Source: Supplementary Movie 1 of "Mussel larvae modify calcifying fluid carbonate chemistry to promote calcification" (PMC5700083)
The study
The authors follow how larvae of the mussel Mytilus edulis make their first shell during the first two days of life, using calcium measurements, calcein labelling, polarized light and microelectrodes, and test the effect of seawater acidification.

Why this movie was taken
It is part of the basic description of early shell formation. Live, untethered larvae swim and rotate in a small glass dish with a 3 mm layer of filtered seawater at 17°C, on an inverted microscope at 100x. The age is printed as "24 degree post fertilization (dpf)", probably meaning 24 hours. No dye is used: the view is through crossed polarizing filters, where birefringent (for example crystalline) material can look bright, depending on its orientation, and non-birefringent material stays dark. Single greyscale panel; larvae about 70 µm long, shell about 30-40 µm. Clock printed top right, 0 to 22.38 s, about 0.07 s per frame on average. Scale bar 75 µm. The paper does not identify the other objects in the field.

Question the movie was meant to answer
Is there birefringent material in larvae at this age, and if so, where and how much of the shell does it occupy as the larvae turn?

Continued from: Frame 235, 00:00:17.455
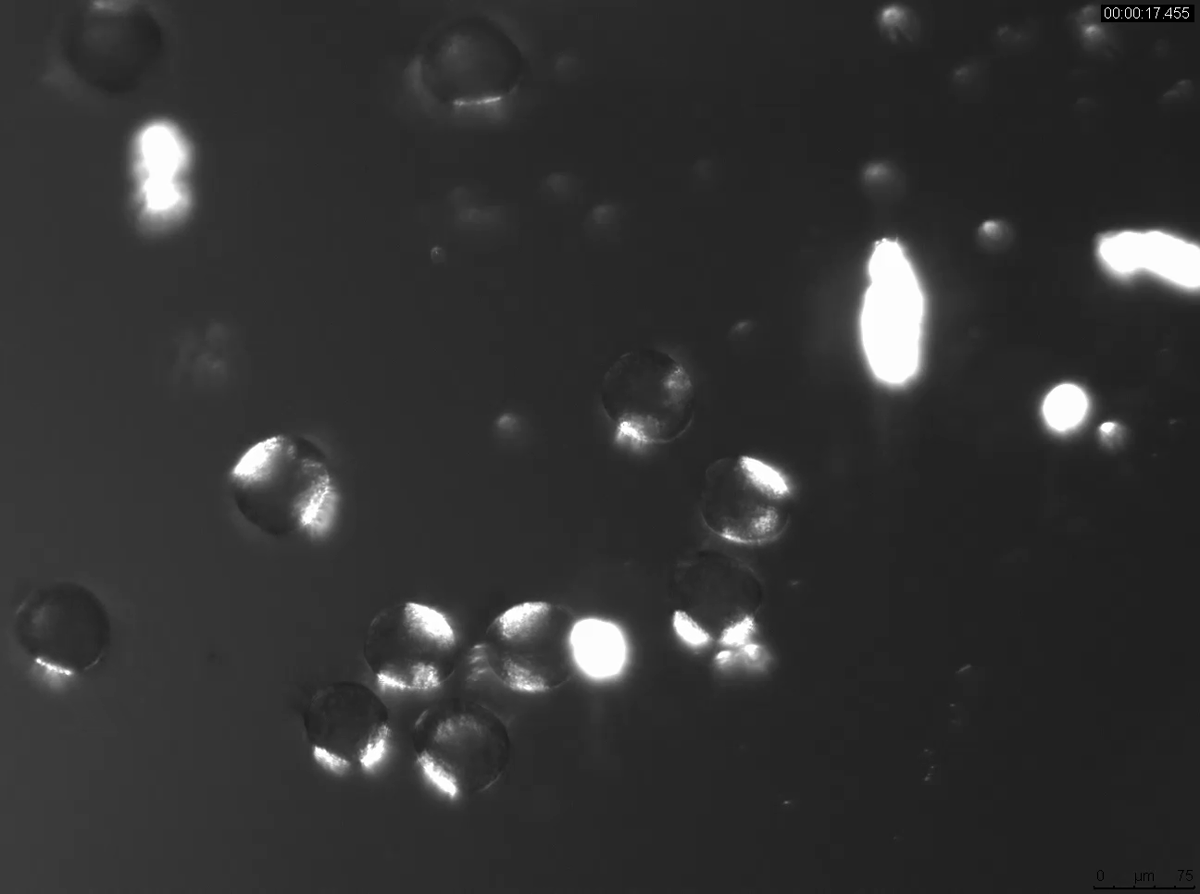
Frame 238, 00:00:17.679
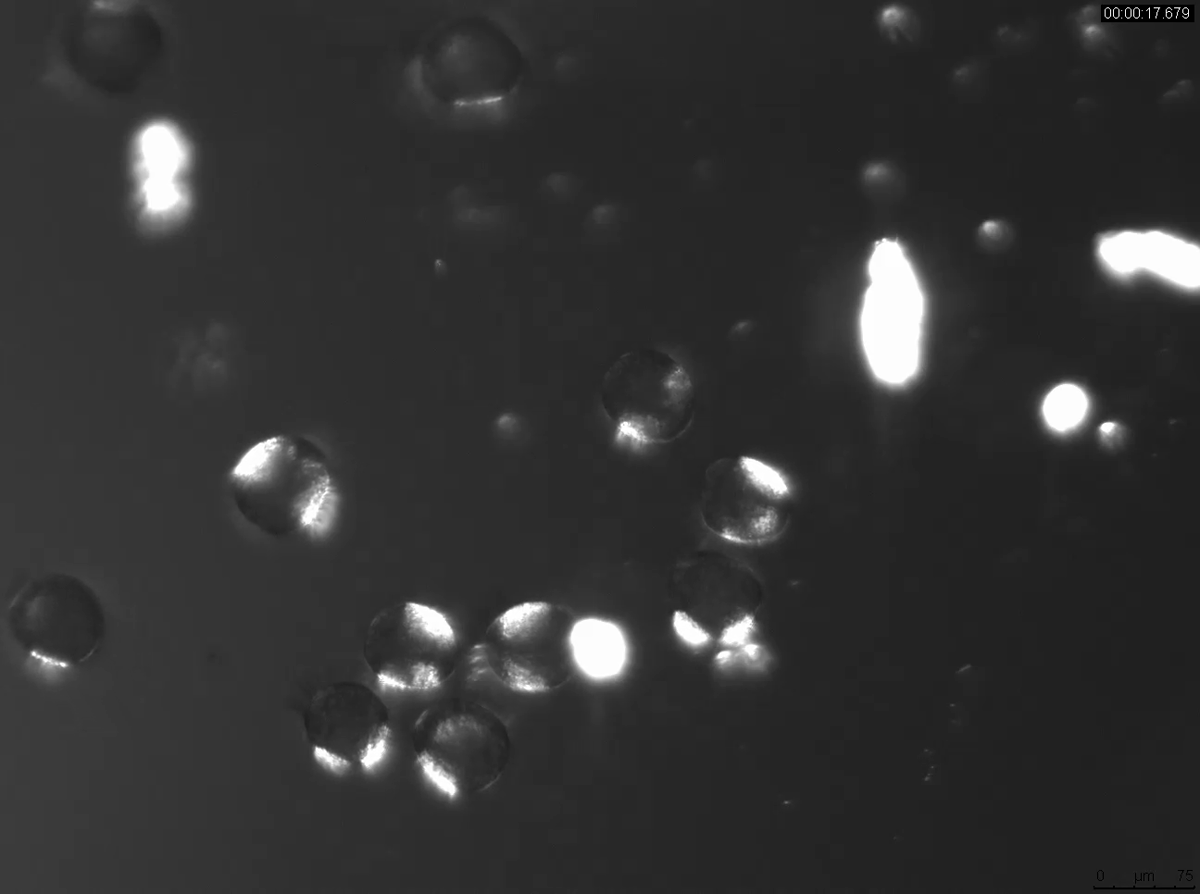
The lone larva keeps gliding, probably on the same slow or hindered ciliary drive. It advances about 7 µm in 0.22 s, roughly 33 µm/s, in fairly even steps and without visible turning. Its thin, beaded streak of birefringent material travels with it at nearly the same angle, as an attached shell should, and dims slightly, by less than a tenth, continuing its decline. The streak is nearly straight and lies along the body edge, which would fit a shell seen edge-on or its hinge region; in Mytilus edulis-like larvae near this age, the shell field flattens and the first birefringence appears at the hinge area (PMC6662379). Without rotation I cannot tell which view this is. The soft glow just outside it is probably out-of-focus shell, so the sharp line may show only part of the material.

The other in-focus larvae keep their places and patterns. One cluster larva has a faint, fuzzy fringe on the side roughly away from its paired patches. These are probably cilia, so a larva that stays put may still be ciliated and able to beat, held by contact or drag.

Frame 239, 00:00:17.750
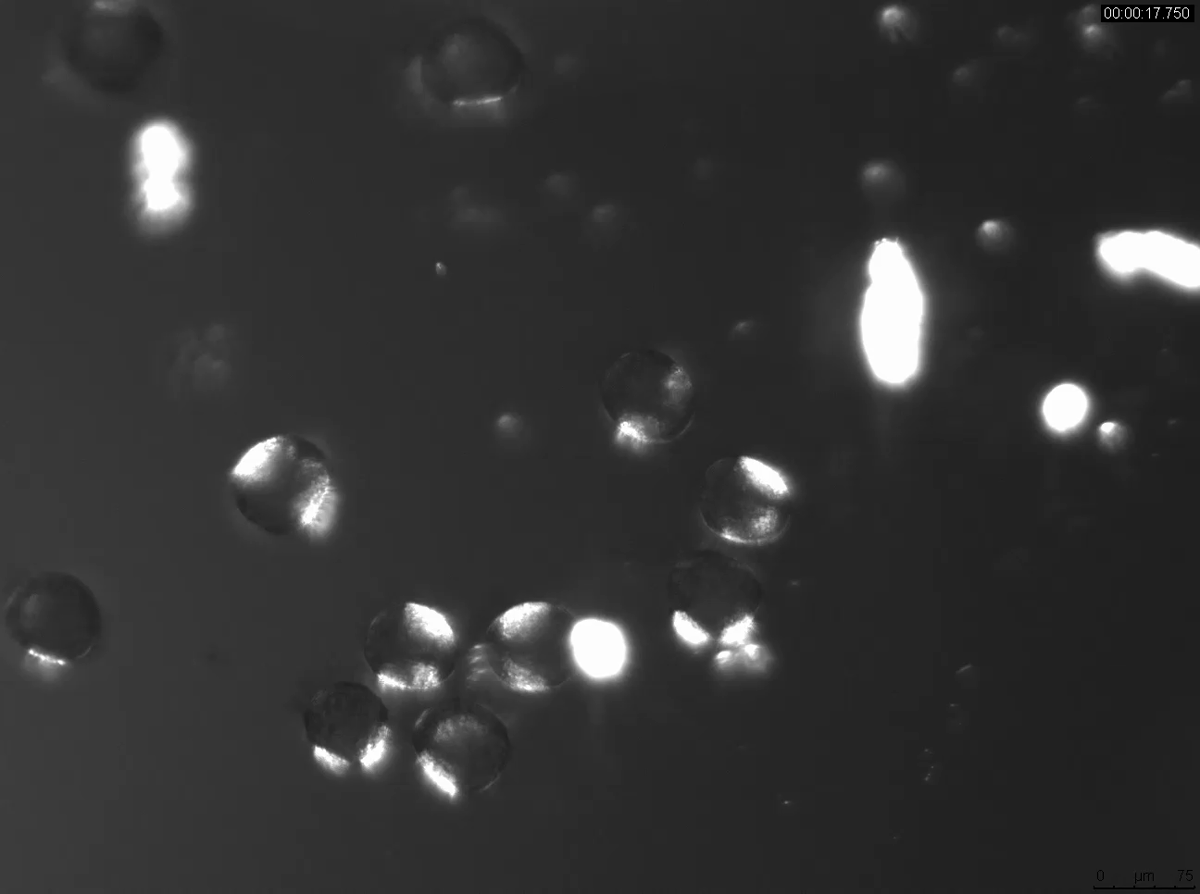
The lone larva keeps gliding at its slow pace, probably on the same weak or hindered ciliary drive. It advances about 2-3 µm in 0.07 s, in line with its earlier 33-35 µm/s, without visible turning. Its beaded birefringent streak and the soft glow outside it move with the body at nearly the same angle, slightly dimmer than before, so both probably belong to this larva's shell. Without rotation, a shell edge and a hinge region still cannot be told apart.

The other larvae in focus hold their positions and patterns, which adds only slight support for body orientation controlling the signal. The fuzzy fringe on the cluster larva is still on the same side, as attached cilia would be, but its beating is not resolved. In swimming snail larvae, beats of roughly 95-216 per second have been recorded (PMC3867405), so frames this far apart cannot show whether the resting larvae are beating against an obstacle or have paused.

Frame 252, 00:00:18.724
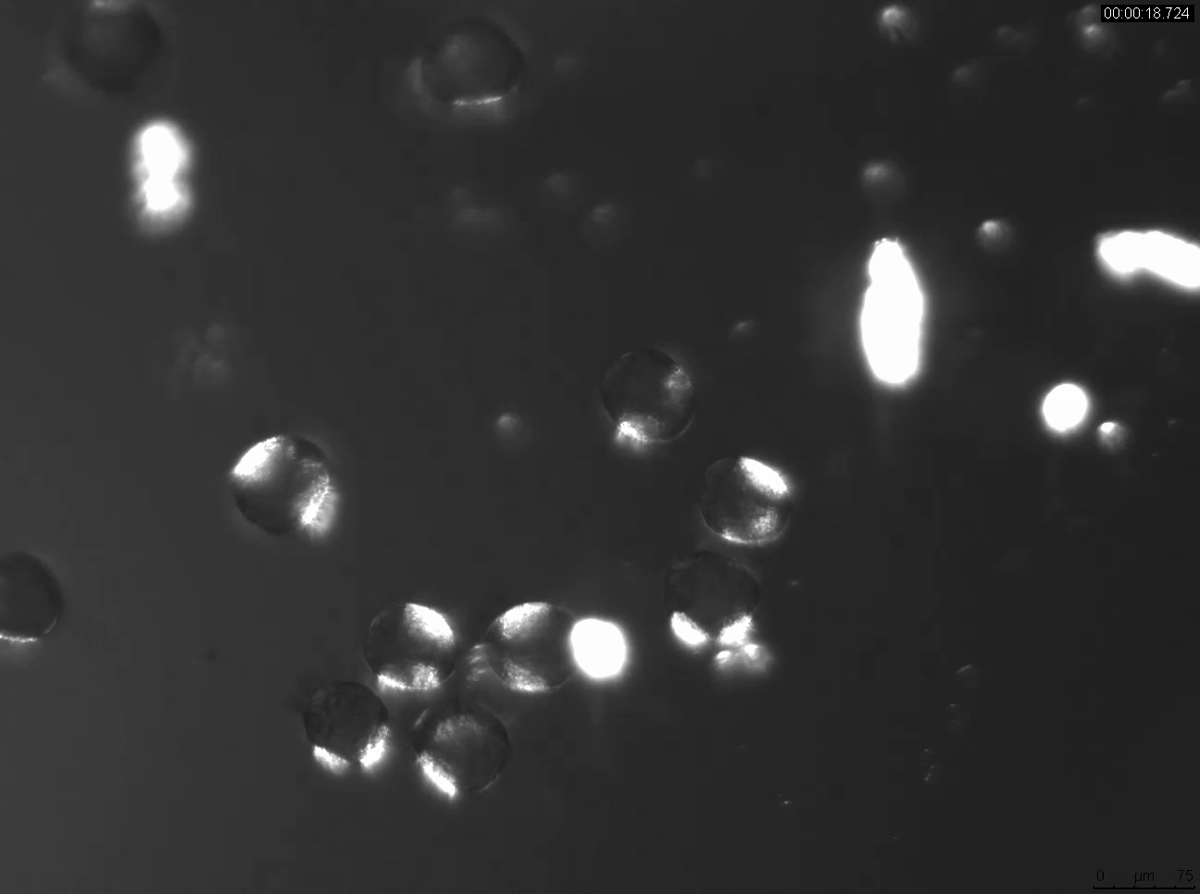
The lone larva keeps swimming toward the edge of the field and is now partly out of view, still probably on slow or hindered ciliary drive. It covers about 37 µm in 0.97 s, close to its earlier pace and without a stop or burst, so neither its drive nor the drag on it seems to have changed much. Its body turns about 10° at the same time. The beaded birefringent streak turns with it and remains on its side, slightly rearward, as a shell fixed to the body would. Its signal drops by about 40% by 18.3 s, before any of the streak has left the field. It is then turning toward the direction perpendicular to the one in which it was dimmest earlier, so it is probably nearing a second extinction. The further shortening comes because part has left the field, not because material is lost.

The other in-focus larvae stay put, apart from a possible shift of a few micrometres in the one beside the clump, and their patterns hold. That agrees with orientation controlling the signal, but without much rotation their paired patches remain ambiguous: two valves, or lobes of one shell.

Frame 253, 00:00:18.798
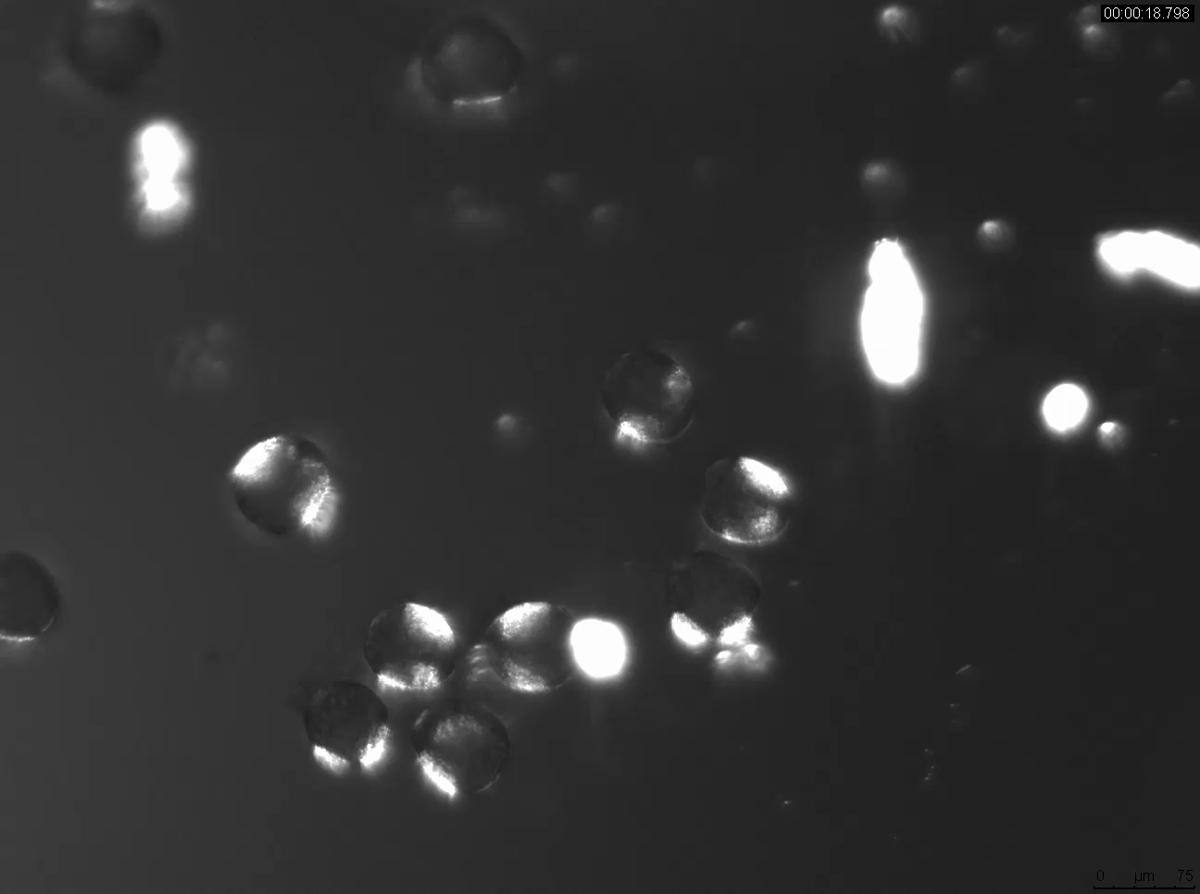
The larvae do not visibly change over this 0.074 s, apart from the lone larva, which glides about 2-3 µm farther out of the field. That is roughly 35 µm/s, its earlier pace, so its probably weak or hindered ciliary drive has not changed, and its birefringent streak moves with the body.

The resting larvae hold their positions and patterns, and the larva beside the clump keeps its two lobes, so any shift there has not continued. In several resting larvae, the dark gaps between patches lie near two perpendicular directions. Fixed extinction directions would do this if they match the filter axes, which are not given. At least one larva has a clearly oblique gap, which extinction alone would explain less easily and a boundary between valves might. With a handful of larvae and no rotation, this is only a hint that both causes could contribute.

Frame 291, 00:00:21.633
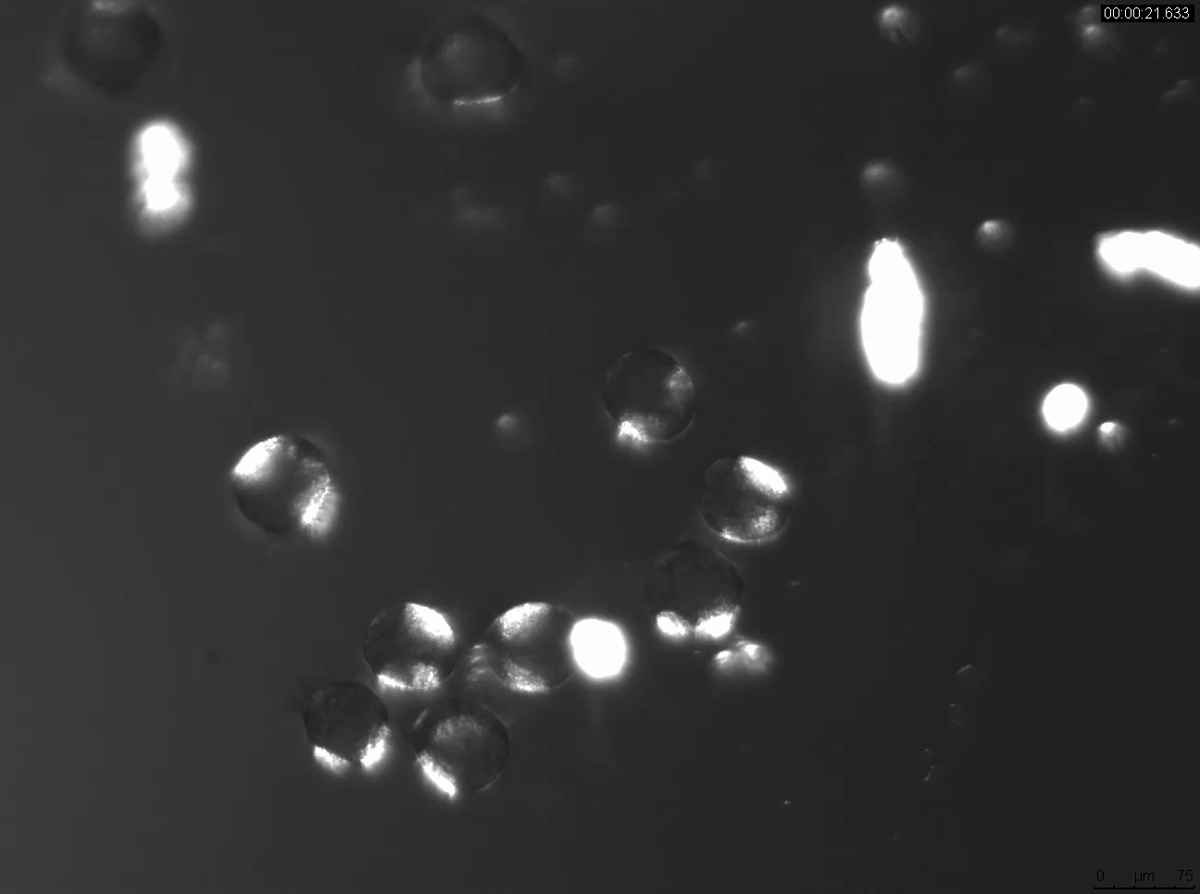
The larva beside the clump works itself free, creeping about 15 µm away, mostly in the second half of the interval. This is only about 5 µm/s, so its cilia are probably pushing against drag or a hold. Its distance from the upper neighbour stays nearly constant while its position around that neighbour shifts by about 10°, which would fit contact or an unseen strand. The neighbour itself stays still.

Both birefringent lobes travel with the larva, and a dark space opens between them and the stationary clump. This settles that both lobes belong to its shell region and the clump is separate. As it moves, one lobe rounds up and the other becomes a fuller wedge without obvious in-plane turning, so a slight roll is likely. The gap between them persists, but two valves and lobes of one shell both remain possible.

The lone larva swims out of the field by about 20.2 s at its earlier slow pace. The resting larvae keep their patterns.

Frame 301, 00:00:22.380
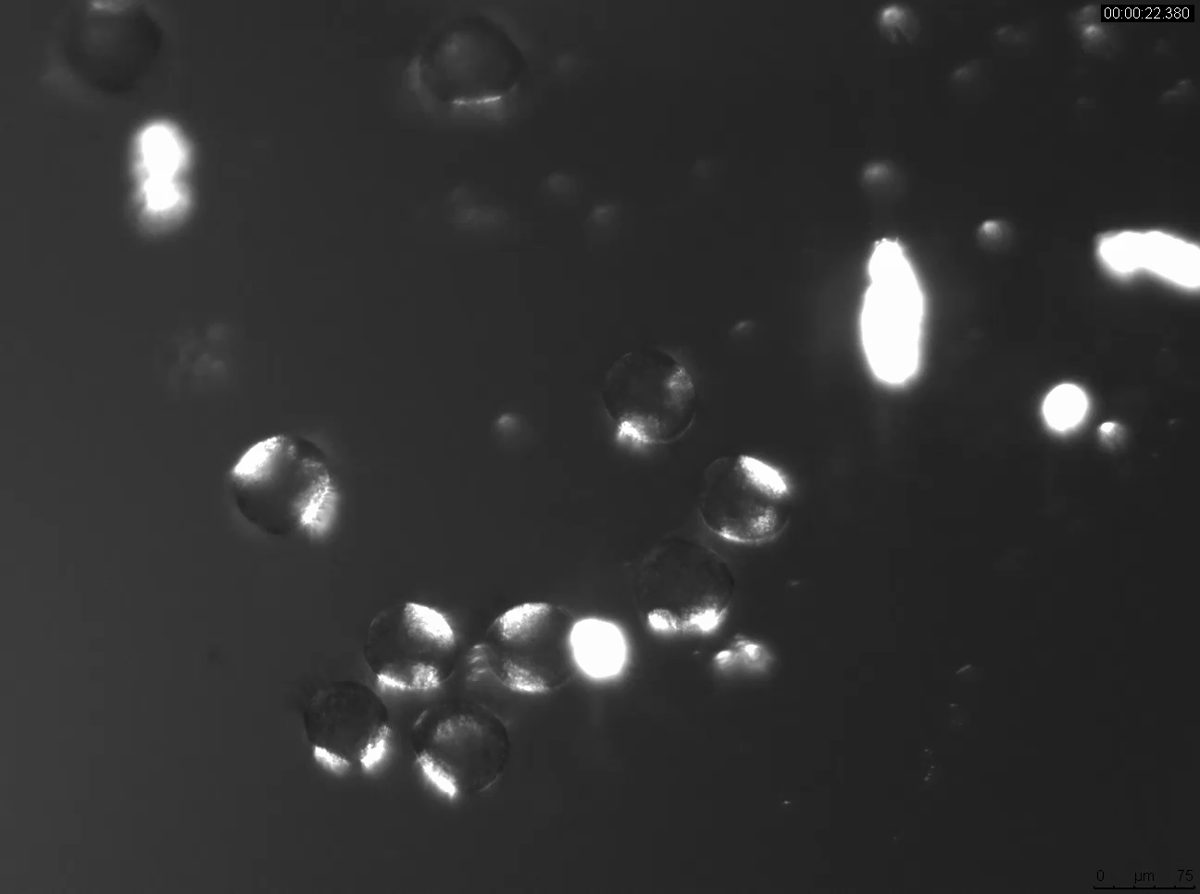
The larva that worked free of the clump keeps creeping away, probably because its cilia meet less resistance. It moves about 8 µm in 0.75 s, roughly 11 µm/s and about twice its recent pace, though still far below free swimming. Its distance from the upper neighbour stays nearly constant as it shifts another 5° or so around it, so contact or an unseen strand remains possible.

Its body shows little in-plane turning, yet the dark gap between its two birefringent lobes narrows and partly fills with signal, especially along the outer edge. A slight roll could do this, by turning crystals in the gap away from extinction or by bringing the edge of the shell into line. The gap therefore need not lack ordered material, but two valves overlapping in projection would look similar.

The other in-focus larvae stay put with their patterns unchanged. The movie thus shows birefringent material confined to the shell region, but any single view may understate its extent.

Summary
Mussel larvae at this age (probably 24 hours) combine ciliary swimming with a young shell that lies on one region of the body. In bivalves, shell-field ectoderm secretes an organic cover and carbonate is deposited beneath it. Here larvae in focus carry birefringent material in patches or streaks at the body edge while most of the remaining body stays dark. From 0 to about 5.5 s, two coupled larvae orbit and stack, and their material changes between bands, ovals and streaks within a second; they then separate, one swimming out by 6.8 s and the other lingering at the cluster until about 8.6 s. A linked larva breaks free at about 8.5 s, shows a beaded arc by 9.9 s, stops beside a foreign clump, then creeps away after about 20 s with two lobes. Another glides past from about 10.4 to 20.2 s, its signal fading, recovering and fading again as it turns. Resting larvae hold their patterns throughout. Rotation, tilt, focus and overlap therefore explain the changes; mineral growth or loss is far too slow.

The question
The movie answers partly. Birefringent material is clearly present, as the frames at 0, 11.487 and 22.380 s show in several larvae, and it sits at the body edge and moves with the body. This agrees with other work on Mytilus edulis-like larvae, where a small shell with birefringence at the hinge area appears at about 24-25 hours (PMC6662379), but contrasts with a report of almost no birefringence in two-day Mytilus galloprovincialis shells (PMC2241824). How much of the shell it occupies is less certain: one larva shows a compact patch at about 8 s, an arc along a quarter of its outline at 9.920 s and two lobes spanning about a third of it at 17.679 s. Single views thus understate its extent. The authors' caption concludes that the entire shell is birefringent; the movie is compatible with that, but the shell outline is not seen independently. Brightness alone cannot identify calcium carbonate or exclude amorphous mineral.

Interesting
1. Larvae may stick together. Strands join two pairs, and one pair turns as a unit before both pairs part. Mucus or tangled cilia are possible; the strands are visible, but their nature is a guess. High-speed differential interference contrast with lectin staining could identify them.

2. Some dark gaps are probably extinction. The glider's streak is dimmest along one direction, brightest about midway and dims again toward the perpendicular. In the larva beside the clump, from about 14 to 20 s, the outer ends of the shell signal turn roughly 12-14° with the body while the gap between its lobes moves only about 3°. In the coupled larva with two ovals, however, the gap turned with the body, and one resting larva has an oblique gap, so valve boundaries may contribute. Confidence is moderate for extinction and low for valves. Rotating the filters around immobilized larvae would test it: extinction gaps should move, valve boundaries should not.

3. Swimming speed varies about tenfold, from 35 µm/s in a lone glider to 250-400 µm/s, and many larvae rest. The range is fairly certain, allowing for depth motion; its cause is not. Weak beating, dish-floor drag, or extra shell weight could contribute. Measuring beat frequency, height above the floor and shell area in the same larvae would separate these.

